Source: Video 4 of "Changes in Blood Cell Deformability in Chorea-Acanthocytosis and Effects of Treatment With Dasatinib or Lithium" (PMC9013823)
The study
The authors use microfluidics to examine blood cells from five patients with chorea-acanthocytosis, a rare neurodegenerative disease with misshapen, thorny red cells (acanthocytes), and from healthy donors, before, during and after off-label dasatinib or lithium treatment of the patients.

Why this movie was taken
It is an example recording for the low-shear shape analysis (about 0.1-3 Pa). Human red blood cells flow through a square 10 x 10 µm channel about 5 mm long and are filmed over the last 435 µm, at speeds up to 3 mm/s. Cells are sorted by eye as normocytes (normal-looking) or acanthocytes (thorn-like protrusions); this example is listed as a normocyte. Donor and treatment are not stated. Greyscale camera images, no fluorescent marker. Top strip: the filmed channel length (scale bar 20 µm). Below: enlarged view of the cell (scale bar 10 µm). Printed clock: 0 to 208 ms, about 2 ms per frame.

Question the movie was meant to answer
What shape does the cell have in the flow, and does it keep or change that shape and its orientation along the channel?

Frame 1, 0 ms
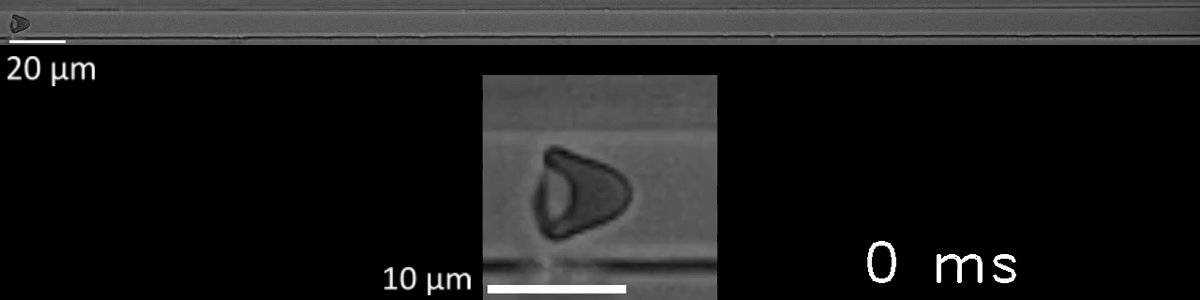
A single human red blood cell is being carried through a square channel about as wide as a small capillary, and the flow has already bent it into a bullet-like cap with a hollow rear. The cell has no nucleus; haemoglobin-rich cytoplasm fills a lipid bilayer tied to a spectrin-actin skeleton. Its spare surface area for its volume lets it fold with little stretching, while the skeleton resists shear and restores the resting disc. In a narrow channel, fluid moves fastest along the axis, pulling the cell's centre ahead while the rim lags. In other studies this yields parachute or croissant shapes, and a single view cannot fully separate them. The test here is whether this membrane holds one steady shape and orientation, as chorea-acanthocytosis may alter the skeleton and its anchoring.

At 0 ms the cell enters the filmed stretch with its rounded nose presumably pointing downstream. The paler rear pocket is probably the concavity, where light crosses less haemoglobin. The cell spans about 7 of the channel's 10 µm, leaving fluid on both sides. Its outline is smooth and free of thorns, fitting a normocyte, but the two trailing edges differ slightly, suggesting mild tilt or asymmetry. One frame cannot show whether this shape is stable.

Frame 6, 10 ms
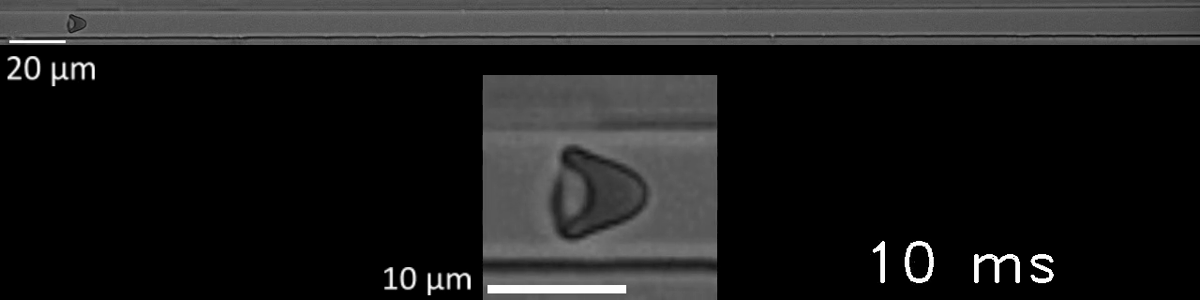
The red cell is being carried nose first while holding its folded shape. It advances about 20 µm in 10 ms, roughly 2 mm/s and almost three of its own lengths, which confirms that the rounded nose points downstream. Through this stretch the rear hollow stays at the back, the outline stays smooth, and the cell neither tumbles nor drifts visibly toward a wall. This suggests that fluid forces pushing the centre ahead of the rim are nearly balanced by the membrane's resistance to bending and the spectrin skeleton's resistance to shear.

The unequal trailing edges also persist, so they are a feature of this cell's pose or fold rather than a passing wobble. Membrane could still be circulating around the cell, since no surface mark would reveal it. In other work red cells take about 100 ms to recover their shape, so 10 ms is too short to exclude slow change.

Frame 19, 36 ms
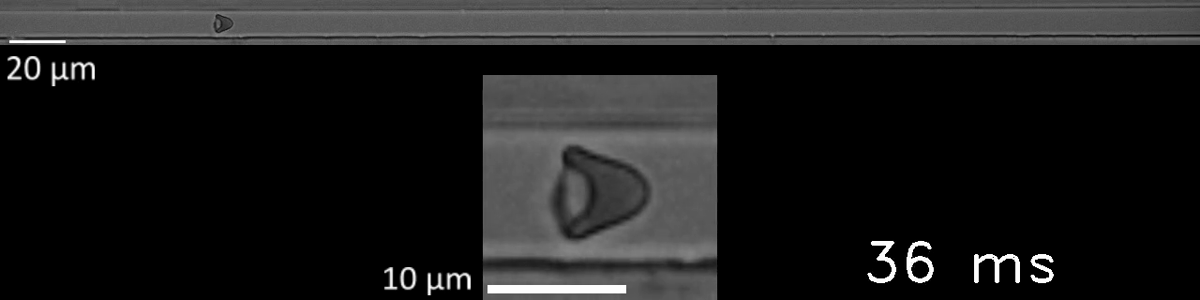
The red cell is travelling at constant speed in an essentially fixed shape, so flow and membrane forces appear to stay in balance. It covers about 52 µm in 26 ms, still close to 2 mm/s with no visible speeding up or slowing down. The nose stays rounded, the rear hollow stays open, and the unequal trailing edges keep their positions. The cell shows no rotation, drift toward a wall or emerging thorns.

The cell probably settled into this form before filming. If it moved at a similar speed through the roughly 4.5 mm upstream, it had about two seconds in the channel, far longer than the shape-recovery time of around 100 ms known from other work. The lasting asymmetry therefore probably belongs to its steady state, perhaps a slightly off-axis position or an uneven fold, rather than to an entry deformation still relaxing. The single view cannot tell these apart.

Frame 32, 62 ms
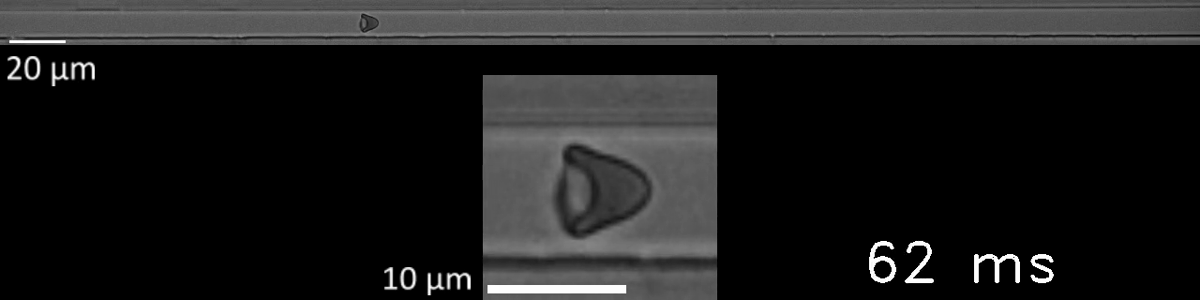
The red cell is still holding its folded shape and orientation, with no visible change as it travels another 52 µm or so in 26 ms, again about 2 mm/s. Its nose stays rounded and leading, the rear hollow stays open, and the uneven trailing edges keep their arrangement. Small differences between frames do not build into a trend.

The longer record fits the steady-state reading. In other work an unloaded red cell recovers its shape over about 100 to 300 ms [PMC7303906], so by 62 ms a relaxing deformation should have lost between a fifth and nearly a half of its size, yet the asymmetry has not visibly faded. At 2 mm/s across side gaps of roughly 1.5 µm, shear beside the cell is about 1,300 per second, or just over 1 Pa in a water-like fluid, within the study's low-shear range. A stiff, off-axis disc would probably have turned noticeably by now. The cell's fixed pose instead suggests that its membrane is compliant enough to adopt a flow-aligned fold, although circulation of membrane around that fold would remain invisible.

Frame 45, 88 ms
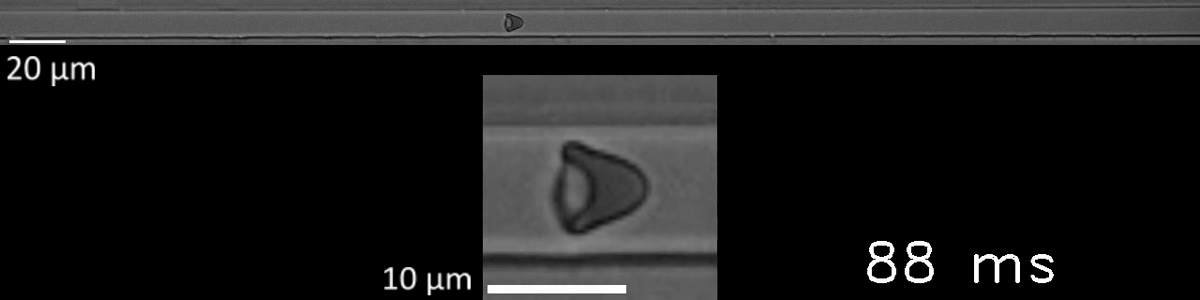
The red cell did not visibly change: it moved another 52 µm or so in 26 ms, again about 2 mm/s, with its rounded nose leading, its rear hollow open and its trailing edges still uneven. By 88 ms, a deformation relaxing over 100 to 300 ms, the range known from other work, should have lost between a quarter and a little over half of its size. The undiminished asymmetry therefore favours, without proving, a steady balance between flow and the membrane with its skeleton.

The cell's midpoint stays close to the channel axis in this view, with similar fluid gaps of roughly 1.5 µm on either side. This weakens the earlier suggestion of an off-axis position, at least in the image plane; an uneven fold, a fixed tilt or an offset in depth remains possible. The fluid in these gaps probably lubricates the cell's passage and helps keep it away from the walls.

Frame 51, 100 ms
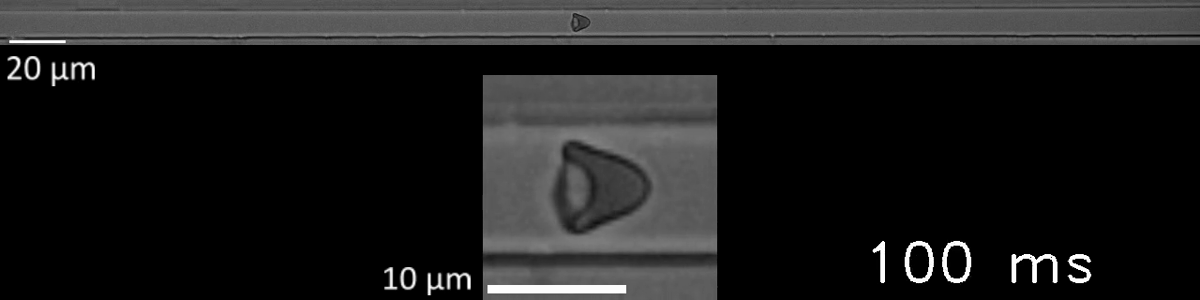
The red cell did not visibly change: it travelled about 24 µm in 12 ms, still 2 mm/s, with its rounded nose leading, its rear hollow open and its trailing edges unequal in the same way.

A deformation relaxing over 100 to 300 ms should by now have faded to somewhere between three-quarters and a third of its starting size. In other work recovery within a flow can be much faster still [PMC7303906], so the unfaded asymmetry argues against leftover entry deformation, the more so after a probable two seconds upstream. The fold is probably a passive balance, in which steady flow keeps loading the membrane and its spectrin skeleton. It need not be a permanent change of form, since the cell might spring back to a disc if the flow stopped, which this movie does not test.

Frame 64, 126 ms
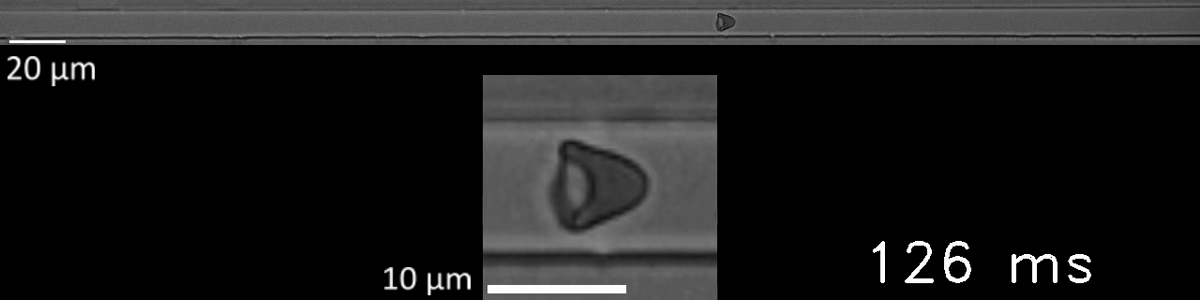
The red cell keeps its nose-first fold and speed, but the rear of the fold now begins to change slowly. Over another 52 µm or so, the dark band behind the hollow thickens, most clearly beside the sharper trailing corner, where the indentation starts to fill; the pale hollow loses close to a tenth of its visible area. The outer length and width barely move. A slow turn around the flow axis or a slight refolding of the rim would both do this; a focus effect is less likely because the channel walls look much the same here, but it is not excluded.

At this speed and size, viscous forces outweigh inertia by roughly fifty to one if the fluid is water-like. The cell therefore does not coast, and its steady speed means the flow driving it is steady too. If the rear change is real, it is happening under a constant load rather than in response to a new one.

In other work on square channels about 10 µm wide, most red cells stay on the axis, many as croissants, and slippers are not seen even at higher speeds; stable slippers need a flatter, rectangular channel [PMC10994673]. This cell's central position and deep rear hollow fit a croissant with an uneven rim.

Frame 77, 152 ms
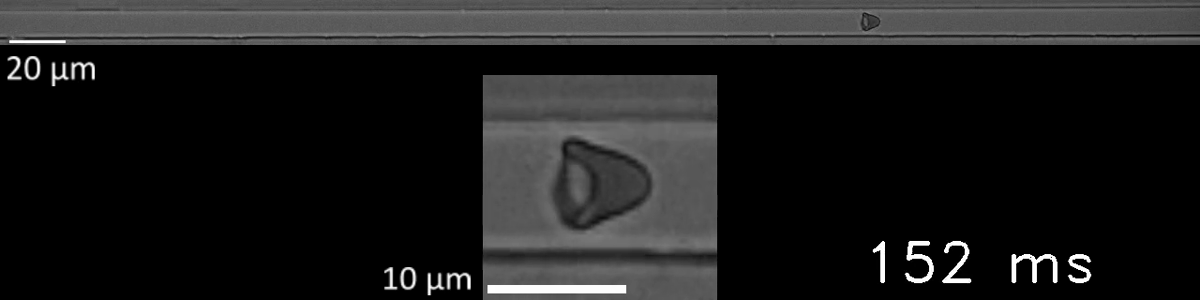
The red cell travels another 52 µm or so at 2 mm/s, nose first and with the same outline, while the slow change at its rear continues. The pale hollow narrows a little further, the dark band behind it thickens to about 1.2 µm, and a thin pale streak shows more clearly inside the rounder trailing corner, probably a fold in the rim. A slow turn around the flow axis or gradual refolding remains possible.

Around 134 ms the cell passes a small bump on one channel wall without visibly swerving or tilting. The rear change was already under way and shows no step there, so the bump probably did not cause it. At such low inertia, a bump this small disturbs the flow only over a distance similar to its own size, so the fluid layer beside the cell probably shields the membrane from most of it. The passage is only a weak test of the fold's stability, but it fits a cell held near the axis by the surrounding flow rather than by wall contact.

Steady flow also cannot reveal how quickly this membrane and its spectrin skeleton would recover if the load changed, so the nearly constant outline alone does not indicate normal stiffness or a healthy donor.

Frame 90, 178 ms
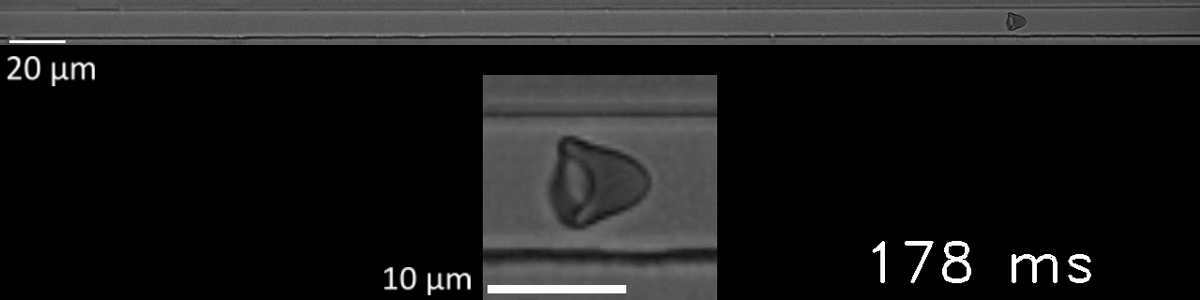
The red cell covers another 52 µm or so in 26 ms, still 2 mm/s, nose first and with the same unequal trailing corners, but its rear keeps drifting in the same direction. The pale hollow is now almost a fifth smaller in view than at 100 ms. The dark band behind it is thicker and merges more smoothly into the sharper corner. The outer length and width have changed by only a few per cent, so the cap as a whole is not collapsing. The direction has held for about 80 ms, which suits a slow turn around the flow axis or a gradual refolding of the rim better than flicker. The walls begin to sharpen here, so focus may add to it.

The lasting corner asymmetry still argues against leftover entry deformation: one relaxing over 100 to 300 ms should by now have fallen to between a sixth and just over half of its starting size. The fold is therefore probably held by flow against the membrane and spectrin skeleton, though its rear is not strictly steady.

The nearly fixed pose has a cost for classification. The camera keeps seeing mostly the same side, and a small thorn on the hidden side or inside the hollow could be missed. The smooth visible outline still fits a normocyte.

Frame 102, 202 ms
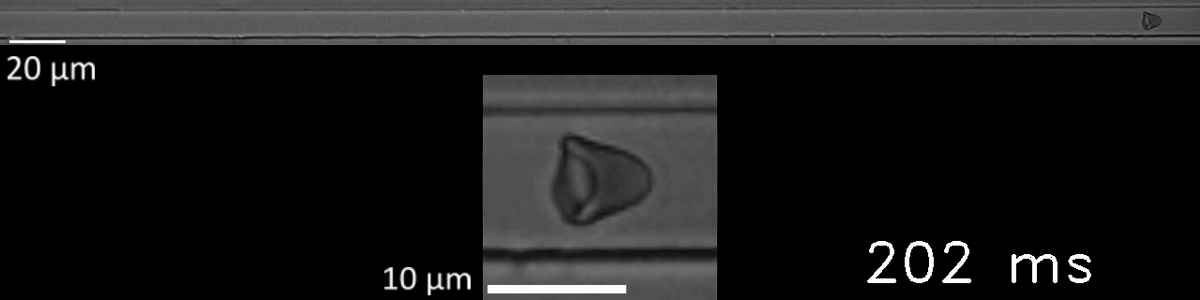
The red cell nears the end of the filmed stretch still folded and nose first, covering about 48 µm in 24 ms, again 2 mm/s. Its pale hollow has narrowed further, the dark band behind it is thicker, and a crisp pale streak now crosses the rounder trailing corner. The hollow has not dimmed relative to the surrounding fluid; the whole field is darker here. The narrowing continues a drift that began near 100 ms, so a slow turn around the flow axis or refolding of the rim is plausible. Wall contrast also changes most in this last part of the channel, so some of the new detail may come from focus.

Over about 400 µm, then, the cell keeps its general fold and nose-first orientation under a stress of just over 1 Pa. Its membrane and spectrin skeleton probably bear this load close to balance, with a slow adjustment at the rear, and recovery after unloading remains untested.

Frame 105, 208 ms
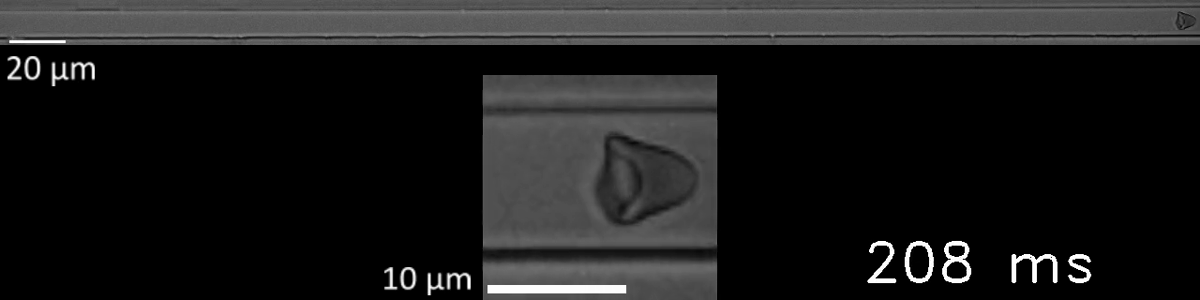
The red cell leaves the filmed stretch in the same general fold and orientation. It covers about 12 µm in the last 6 ms, still 2 mm/s, and its jump within the enlarged view is only the crop reaching the image edge. The hollow looks no wider than before and perhaps slightly narrower, so the slow change at the rear has not reversed; optical changes near the edge of the field make these last frames weak evidence for its rate.

The movie's answer is that this cell stays nose first and folded for roughly 415 µm, close to 60 of its own lengths, without tumbling, while its rear hollow slowly narrows over the second half. One trailing corner remains sharper than the other. It is probably the folded rim seen nearly edge-on rather than a thorn, though one viewpoint cannot prove that.

Membrane and spectrin skeleton thus appear to hold a near-steady balance with the flow. Whether disease or treatment shifts that balance cannot be judged from a single cell of unstated origin; it needs shape counts across many cells and donors.

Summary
A single human red blood cell crosses the filmed channel as a nose-first, hollow-backed cap. Flow is fastest on the channel axis, so it probably pushes the cell's middle ahead of its rim. The bilayer resists bending and the spectrin skeleton resists shear. Spare membrane area lets the cell fold with little stretching.

The fold is already present at 0 ms and lasts to 208 ms, over about 415 µm at a steady 2 mm/s. The cell stays near the axis in this view and never tumbles. Its length and width hold to within a few per cent. The unequal trailing corners persist. Unloaded red cells recover over 100 to 300 ms in other work, often faster in flow [PMC7303906], and this cell probably spent about two seconds upstream, so leftover entry deformation is unlikely.

The rear is less steady than the outline. After a small early decrease, the pale hollow is nearly constant from about 36 to 100 ms. It then narrows progressively, losing almost a fifth of its visible area by about 170 ms and more by the end. Meanwhile the dark band behind it thickens and the indentation beside the sharper corner fills. This points to a slow turn around the flow axis or slight refolding; focus and lighting also change, mainly in the last part of the channel.

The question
The cell is a rounded, asymmetric cap with a rear concavity, best described as a croissant with an uneven rim. It keeps this general form and its nose-first orientation along the filmed stretch. Other work in square channels about 10 µm wide finds mostly centred cells, with croissants and no slippers [PMC10994673], which fits.

The movie answers this clearly for the side outline. It answers only partly for the full three-dimensional shape and for turning around the flow axis, because the rear changes slowly after about 100 ms and there is one viewpoint. I see no separate thorns, which fits a normocyte. One cell of unstated origin cannot show an effect of disease or treatment.

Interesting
1. The trailing corners stay unequal although the cell looks centred. The fold may be tilted, offset in depth, or uneven because the skeleton is uneven. I am confident of the asymmetry, not its cause. Simultaneous views through two perpendicular walls, with the cell stopped and restarted, would test whether it refolds the same way.

2. The hollow narrows steadily from about 100 ms while speed and outer size stay constant, so no visible change in load explains it. Simple blurring does not account for the part before about 170 ms, and I have moderate confidence that it is a real slow turn or refolding. The sharper details in the last 20 ms are less certain, because optics change there. Filming a longer stretch at several focal depths, or in three dimensions, would separate these.

3. The cell holds its pose under an estimated wall-gap stress of just over 1 Pa, assuming a water-like fluid. Its membrane could be circulating or stationary around the fold, and the unmarked surface cannot show which. A small bead bound to the membrane would reveal circulation and any turning; suddenly stopping the flow would measure recovery, comparable between patient and donor cells.

